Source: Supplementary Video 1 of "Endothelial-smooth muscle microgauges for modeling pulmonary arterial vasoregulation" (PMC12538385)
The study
The authors mould small PDMS wells (0.9 × 0.5 mm), each with two flexible rectangular cantilevers 0.5 mm apart, and fill them with human cells in a collagen type I gel. Cantilever deflection is used to calculate the force the cells generate. The aim is a pulmonary artery model for studying control of vascular tone.

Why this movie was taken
It follows one well of the three-cell-type version over time after seeding. The cells are pulmonary arterial endothelial cells, pulmonary arterial smooth muscle cells and dermal fibroblasts (standard mix 5:4:1). It is differential interference contrast, single slices from z-stacks, 10x, on a laser scanning confocal, one frame every 15 min for 18 h in total. Single panel, seen from above; scale bar 100 µm. Some cells carry blue or magenta signal; the caption does not explain it. The companion movie uses SpyFast cytoskeletal dyes on endothelial and smooth muscle cells, so these may be the same dyes, but which colour is which is not stated.

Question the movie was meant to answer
What do the cells, the gel and the two cantilevers do over the hours after seeding?

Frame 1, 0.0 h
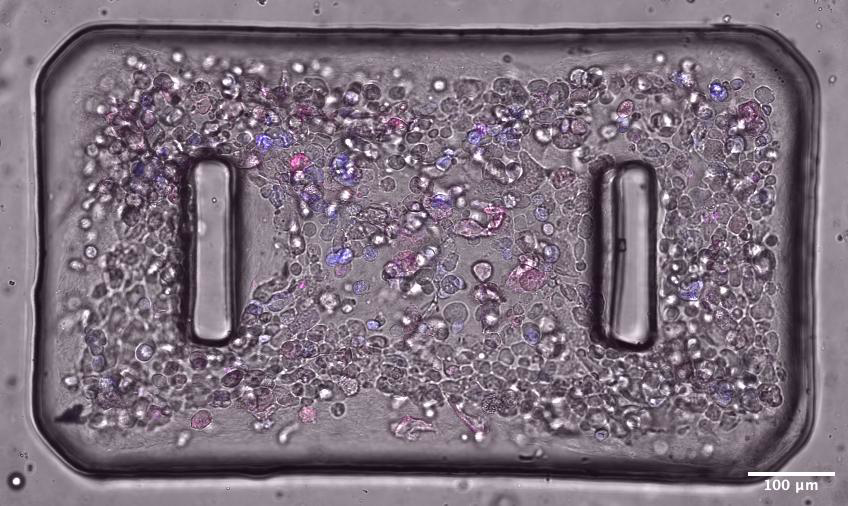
This microtissue is a small mechanical circuit. Pulmonary arterial endothelial cells, smooth muscle cells and fibroblasts share a collagen I gel that encloses two flexible cantilevers. In other collagen gels, suspended cells grip fibrils through integrins, spread, and pull with actomyosin. Their combined traction draws the fibres together, expels fluid and compacts the gel. Here the cantilevers should resist that shortening, so tension would build along the axis between them and bend them inward. Smooth muscle cells and fibroblasts probably supply most of the force, while endothelial cells can adjust smooth muscle tone. The movie tests whether scattered cells become one load-bearing tissue, and when.

At the start the cells are still mostly individuals. Most are rounded and separately outlined, as expected soon after detachment and seeding, and they occupy most of the well, encircling both cantilevers and leaving a cell-poor margin at the walls. Seeding is uneven: a cell-poor strip already borders one post's inner face, while at the other post cells reach the face. A few have begun to attach: some between the cantilevers are flattened with broad, thin edges, and a few near one long wall are elongated. No shared alignment or compact band is evident. The cantilevers stand roughly parallel; the doubled edge on one could be a slight lean or simply its base and tip seen together, so this frame serves as the reference rather than evidence of force. Two fluorescent signals mark scattered cells, but this movie alone cannot assign them to cell types.

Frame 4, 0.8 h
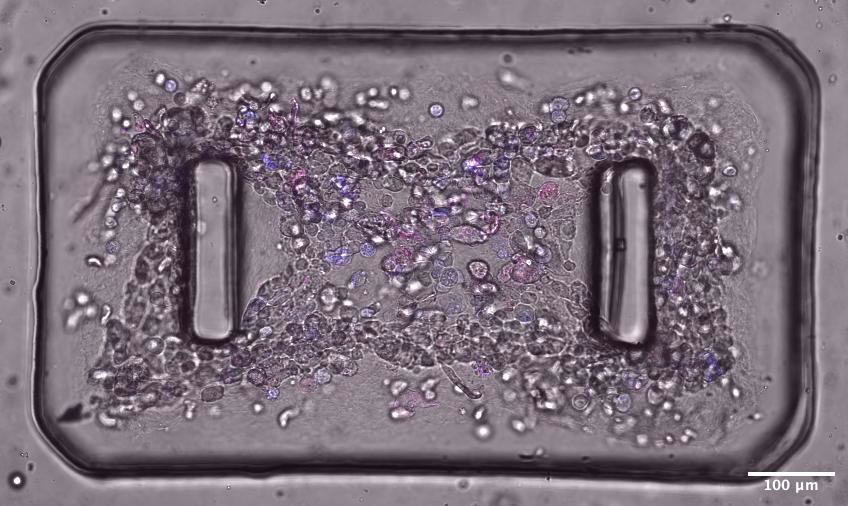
The tissue has begun compacting before most of its cells have elongated. Its outer edge pulls in by roughly 35–45 µm at both ends, and the long sides sink into a waist between the two posts, while cells crowd around the posts themselves. That shape is what a contracting sheet takes when the cantilevers obstruct its shortening. Much of the retreat happens in the first 15 minutes, then it slows, perhaps as the gel stiffens and resists.

Early actomyosin traction on collagen is the likely driver, with cell–cell adhesion helping to pack the still-rounded cells. A faint fibrous rim outside the cell mass suggests that the gel is also leaving the wall, and some rounded cells are left behind in this margin. Several spread cells midway between the posts barely move, so they may be anchored to the floor or balanced between opposing pulls.

The cantilevers' inner edges creep toward each other by only 1–2 µm each, near the limit of what can be seen, so bending may have begun but compaction far outpaces it.

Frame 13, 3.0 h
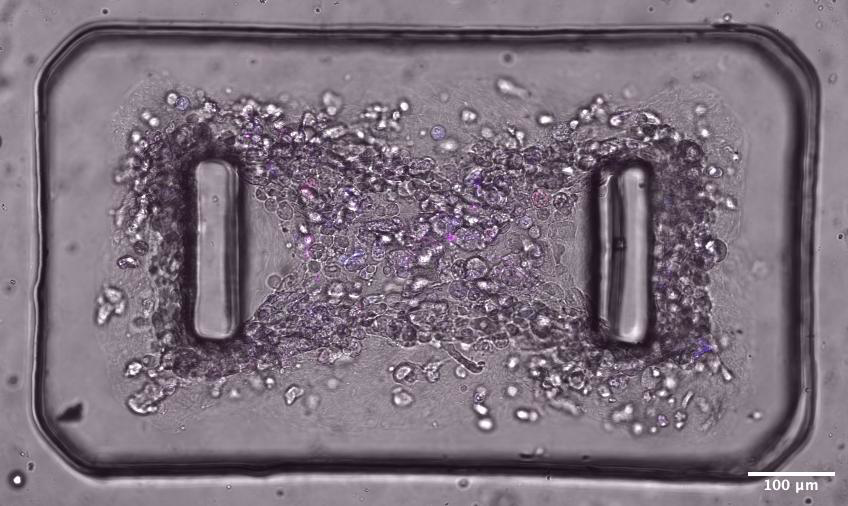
The gel is now carrying cells inward as one connected material, and the cell mass is tightening around the cantilevers. A cluster of rounded stray cells beyond one cantilever moves about 35 µm toward it without elongating, so fibrils pulled by the main mass probably tow it. This supports the idea that the gel has left the wall at that end. The tissue edge there retreats fastest until about 1.5–2 h, then creeps, as it would if denser collagen were resisting further compaction.

Cells pack so closely around the posts that their outlines blur, while the two long-side bands tighten and slant into the waist. These bands probably carry much of the load: the cell-poor wedge persists against one post's inner face, and a second gap widens at the other, where flattened cells that had reached the post draw away from its middle.

Both posts lean slightly. Their inner edges shift about 2 µm toward each other, with a widening shadow, while the bases stay put; opposite directions favour real bending over drift, though it is still small. Fluorescence dims, but bleaching or focus could explain that without cell loss.

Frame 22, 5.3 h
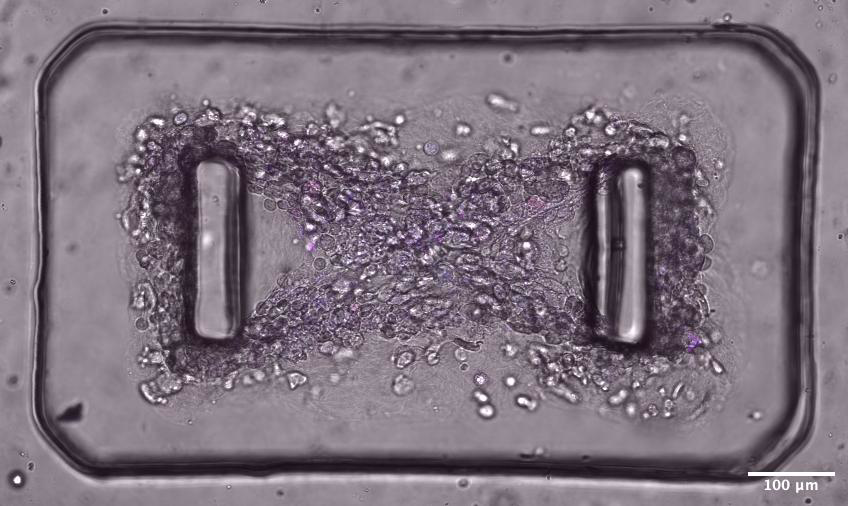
Tension is now being organised into defined load paths, and the tissue between the cantilevers is becoming an X-shaped bridge. Both long sides draw further into the waist, and cells pack into slanting tracts running toward the ends of the posts. From about 4.1–4.6 h, fine straight strands appear near one cantilever, running from the centre to its corner. They are probably collagen fibrils pulled taut, perhaps with cells elongating along them. The middle of each post's inner face stays cell-poor, as expected if tension is routed to the corners.

The gel is still towing poorly spread cells: the stray cluster moves about another 35 µm and meets the main mass, while rounded cells along both long sides drift inward roughly 15–20 µm. The gel is therefore compacting beyond the dense tissue.

A new dark contour appears on one post's inner face by 5.1 h, perhaps gel or cells peeling away. The cantilevers keep bending slowly: their inner edges move about 1 and 2.5 µm toward each other in a steady creep, while the base outlines stay where they were, so the tissue is already loading both posts.

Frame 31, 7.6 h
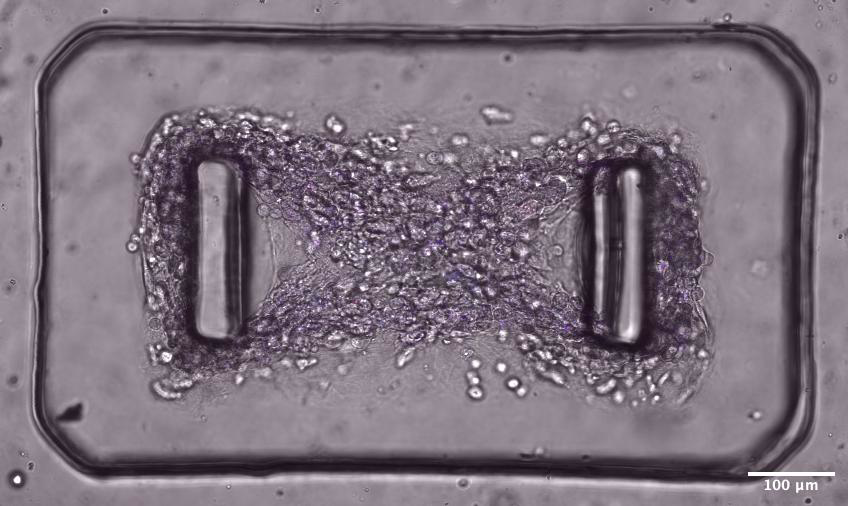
The tissue is shifting from compaction of loose, rounded cells toward a continuous, tensioned sheet. Cells in the slanting tracts are now longer and more aligned along the load paths, and many rounded outlines in the bridge have become harder to separate. This suggests spreading and closer cell–cell contact.

By about 6.6–7.1 h, thin elongated cells or taut matrix bands line the outer faces of the tissue beyond both cantilevers, and the bumpy margin there becomes smoother. Tension probably aligns boundary cells around the posts.

The inner wedges also gain clear edges. Fine strands and spindly cells frame the gap at one post from about 6.6 h, and a thin concave border crosses the gap at the other by 7.6 h, consistent with material stretched between corner anchors.

Stray cells beside the waist drift inward another 15–20 µm, so the gel is still compacting while the waist itself barely narrows. Both cantilevers bend further, by roughly 2 and 3 µm at their inner edges, toward each other over unmoving bases, so the reorganising sheet is pulling harder on its anchors.

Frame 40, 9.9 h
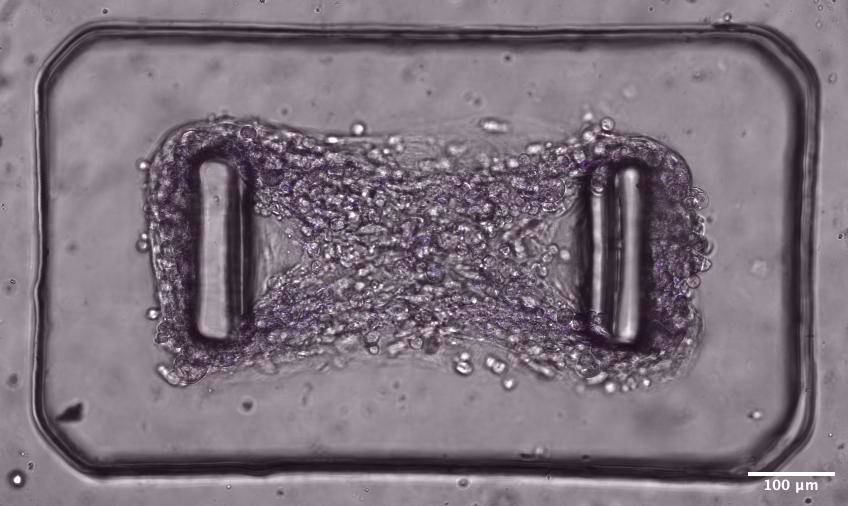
The microtissue is now rounding off into a body with a continuous, tensioned boundary. From about 8.6 to 9.1 h the ragged margin around the corners beyond the cantilevers resolves into a smooth, sharp contour, and the outer face at one end retreats roughly 10 µm. Along the waist, smooth concave bands stretch from post to post, and the strays beside one long side are drawn in another 10–25 µm to meet it. Surface cells or collagen pulled circumferentially probably form this rim, and cell–cell adhesion may help to smooth it. A spindly cell or matrix strand strengthens one border of an inner wedge, much as fibroblasts migrate tangentially along gap edges in similar collagen tissues (PMC4799373).

Cells have also begun to leave. From about 9.4 h a dark, rounded cell pushes out of the dense bridge into the margin of one free side, and by 9.6–9.9 h several rounded, translucent cells protrude from the outer face beyond one cantilever. They may be squeezed out, blebbing or dying, or simply not integrated.

Many bridge cells look round, but the tissue is losing fine detail while the well wall stays sharp, so it is probably thickening or lifting through the plane, and cell shapes are hard to compare with before.

Both cantilevers lean inward by another 2–3 µm.

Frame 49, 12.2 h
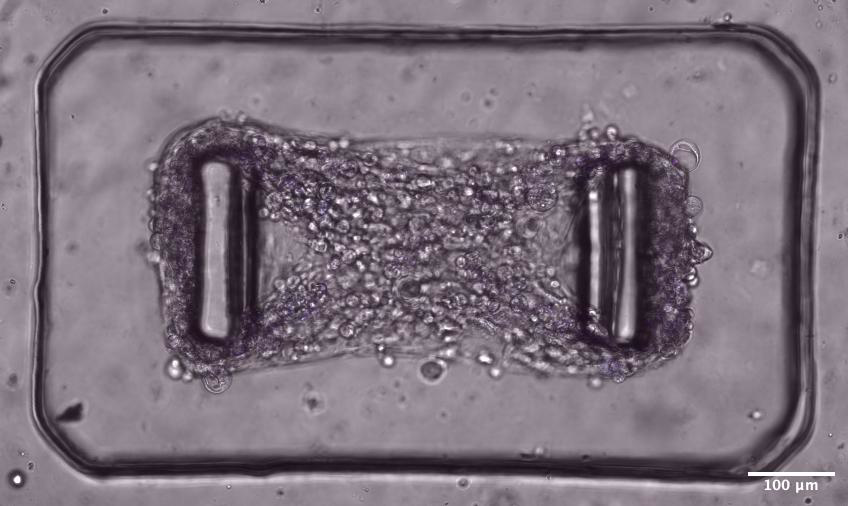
The tissue is still compacting at its ends, and its tension keeps bending the cantilevers. Both outer faces retreat roughly 5–9 µm and the corners beyond the posts tuck in, while the waist hardly narrows, so the body becomes more rectangular. Stray cells along both long sides are drawn against or into its smoother rim, probably by continued gel and cell-cortex contraction. Both posts shift inward by about 3 µm against a stationary well wall. Opposite shifts over still bases favour bending over drift, but focus could still contribute.

Traffic also runs the other way: the dark, rounded cell that had entered the margin of one long side crosses the rim by about 10.4–10.6 h and then sits against its outer surface, probably squeezed out.

One inner wedge partly closes: fine strands fan out from the post face at about 10.6–11.7 h, then cells or matrix blur the gap.

Along the outer face and corners, some surface cells swell into thin-walled, translucent balloons, one reaching roughly 30–35 µm by 12.2 h. This strengthens the case for blebbing or membrane failure in dying cells, rather than simple extrusion, though no death marker confirms it. Most bridge cells look round, but the tissue keeps losing fine detail in this plane, so elongated cells deeper in it cannot be excluded.

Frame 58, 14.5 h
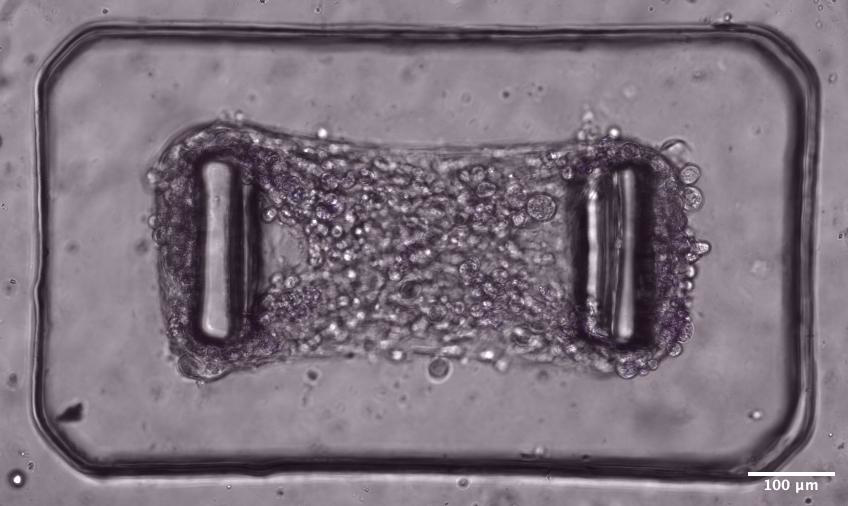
The microtissue shortens little now but is still tightening across its bridge and pulling on its posts. The ends have nearly stopped retreating, but one long side draws in by roughly 6–8 µm, and a large granular cell within the bridge, near one post, shifts about 14 µm toward the midline. The rim and nearby tissue are therefore probably still contracting together. The cantilevers pause until about 13 h, then one bends inward by some 3 µm more and the other by about 1 µm, so force probably rises again toward the end of this interval.

The expelled cell stays pressed against the outside of the opposite rim and hardly moves.

One inner wedge shrinks slightly as cells crowd its tip. At the other the fanned strands fade after about 12.7 h and the gap turns hazy but remains poor in cells. The slanting tracts are less distinct among round cells, suggesting more even packing, though the tissue is also growing blurrier in this plane.

At the outer corner, the largest balloon persists with particles inside until 13.2 h, then shows only as a crescent from 13.7 h. Partial collapse, or rotation or movement out of the plane, could each explain that. Other surface cells swell beside it, which suggests localised membrane failure, still without a death marker.

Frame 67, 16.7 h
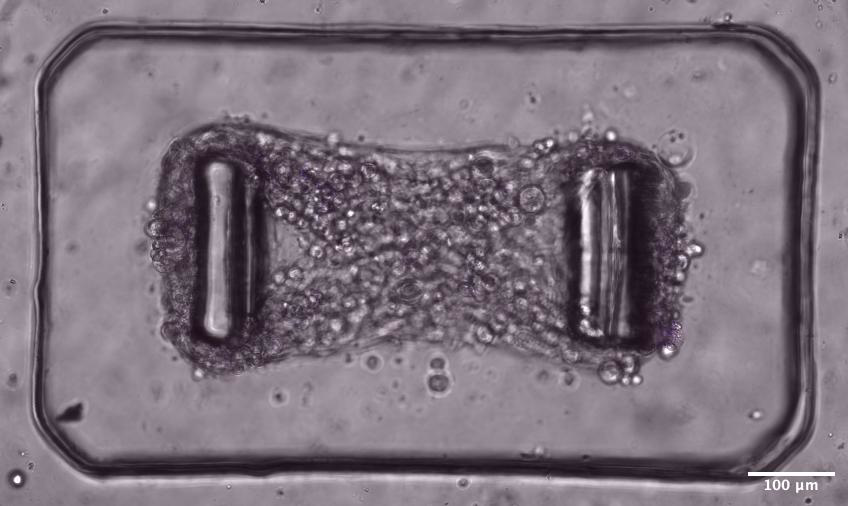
The microtissue is tightening faster, and its cantilevers give the clearest sign yet of carrying that load. One post's inner edge moves roughly 8 µm inward in small, same-direction steps, while the opposite post shifts a few micrometres toward it and the well wall stays put. Opposed, progressive movement favours bending by actomyosin tension, although focus could contribute.

The waist also narrows by roughly 15–20 µm, mostly from one long side. That same side is expelling cells: a second rounded cell, visible inside the rim at about 14.9 h, passes outward through it by about 16.4 h, travelling nearly 30 µm against the inward-moving tissue. It pushes up against the cell already outside, which shifts about 17 µm away. Compaction and a closing rim may squeeze out poorly attached or dying cells. More rounded cells protrude from the outer faces and one corner, perhaps by the same route.

Both inner wedges remain cell-poor between converging tracts. The largest balloon at the outer corner shows whole again from 14.7 h, about 40 µm wide, and persists, so its earlier crescent was not a lasting collapse.

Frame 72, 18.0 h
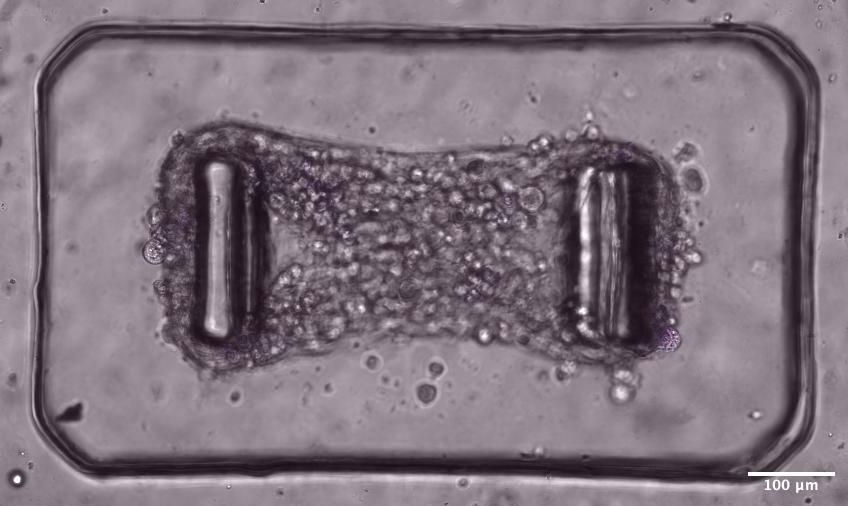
The microtissue is close to a mechanical standstill while it sheds cells from its surface. The waist narrows by only about 5–8 µm, now from both long sides, and neither cantilever clearly moves further inward after about 17 h; the posts probably balance most of the tension along their axis, though an hour is too short to call it a plateau. Cell-poor triangles remain at both inner faces.

The large balloon at the outer corner shrinks from about 40 µm to a small granular remnant between 17.0 and 17.7 h. Step-by-step volume loss with debris favours membrane failure and death over a focus change, though no marker confirms it. Beside it, a swollen body separates from the rim, and at the other corner a rounded cluster moves about 20 µm outward. The expelled pair beside the waist drifts further away, so these cells have lost their mechanical link to the tissue. A labelled corner cell rounds up but stays attached.

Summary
Suspended vascular cells and fibroblasts turn a collagen gel into a tissue held between two flexible posts, probably by pulling fibrils with actomyosin while adhering to one another. At 0 h, mostly separate, rounded cells occupy about 820 × 425 µm. The mass retreats quickly within 0.8 h, and by 3.0 h it has a waist and crowded posts, while unspread stray cells are towed inward through the gel. Between about 4 and 8 h, slanting tracts form an X-shaped bridge, with cell-poor triangles at the inner post faces; one of these gaps was present at seeding and the other opened by 3 h. By 9.9 h the ragged margin is a smooth, concave rim and little gel remains visible outside it. Shortening then slows, and the tissue is about 600 µm long and 215 µm across the waist at 18 h. The posts bend toward each other slowly through almost the whole movie, with a pause near 12–13 h, the fastest stretch from about 13 to 17 h and little change after that. From about 9.4 h, cells are squeezed out through one free side, and from about 10 h surface cells balloon, some later being shed.

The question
The movie answers most of this. The cells and gel compact together, fastest early (0–3.0 h), form a continuous rim by 9.9 h, and have nearly stopped narrowing by 18.0 h. The cantilevers bend inward: over 18 h their edges move roughly 14–17 µm at one post and 25–28 µm at the other, in opposite directions. The one base outline that could be tracked stays within about 1 µm until 14 h and shifts about 3 µm by the end. Most compaction precedes most bending: by 3.0 h the ends have already retreated by about 60 µm each, but each post edge has moved only 3–4 µm. Single slices and changing focus leave the exact size uncertain. Force, whether it has reached a plateau, and each cell type's contribution cannot be read here.

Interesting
First, compaction and bending are out of step: the gel collapses within hours, but the posts bend fastest after 13 h, when the outline hardly shortens. Stiffening matrix, or stronger contractility as cells settle, could each explain it. I am confident of the order, less of the cause. Timed blebbistatin, or gel stiffness measured at 3 h and 16 h, would separate them. Most bridge cells look round late on, but the tissue loses fine detail from about 8–9 h while the well wall stays sharp, so it is probably thickening or lifting through the plane, and I would not infer cell shape from this.

Second, cells leave a tightening tissue. Two rounded cells pass outward through one long rim at about 9.4–10.6 h and 14.9–16.4 h, while ballooning concentrates on outer faces and corners; one balloon reaches about 40 µm, then shrinks to a granular remnant at 17.0–17.7 h. This could be extrusion of dying cells, or death at a stressed or poorly anchored surface. I am sure of the outward movement and moderately confident of death. Live caspase and membrane-permeability dyes, with contraction inhibited, would help.

Third, cell-poor triangles persist at the inner post faces, probably shielded from tension routed to the corners. I am sure of the pattern, but uneven seeding contributes at one post, where the gap was there from the start. Rounded posts, collagen reflection imaging and local laser cuts would separate these explanations.

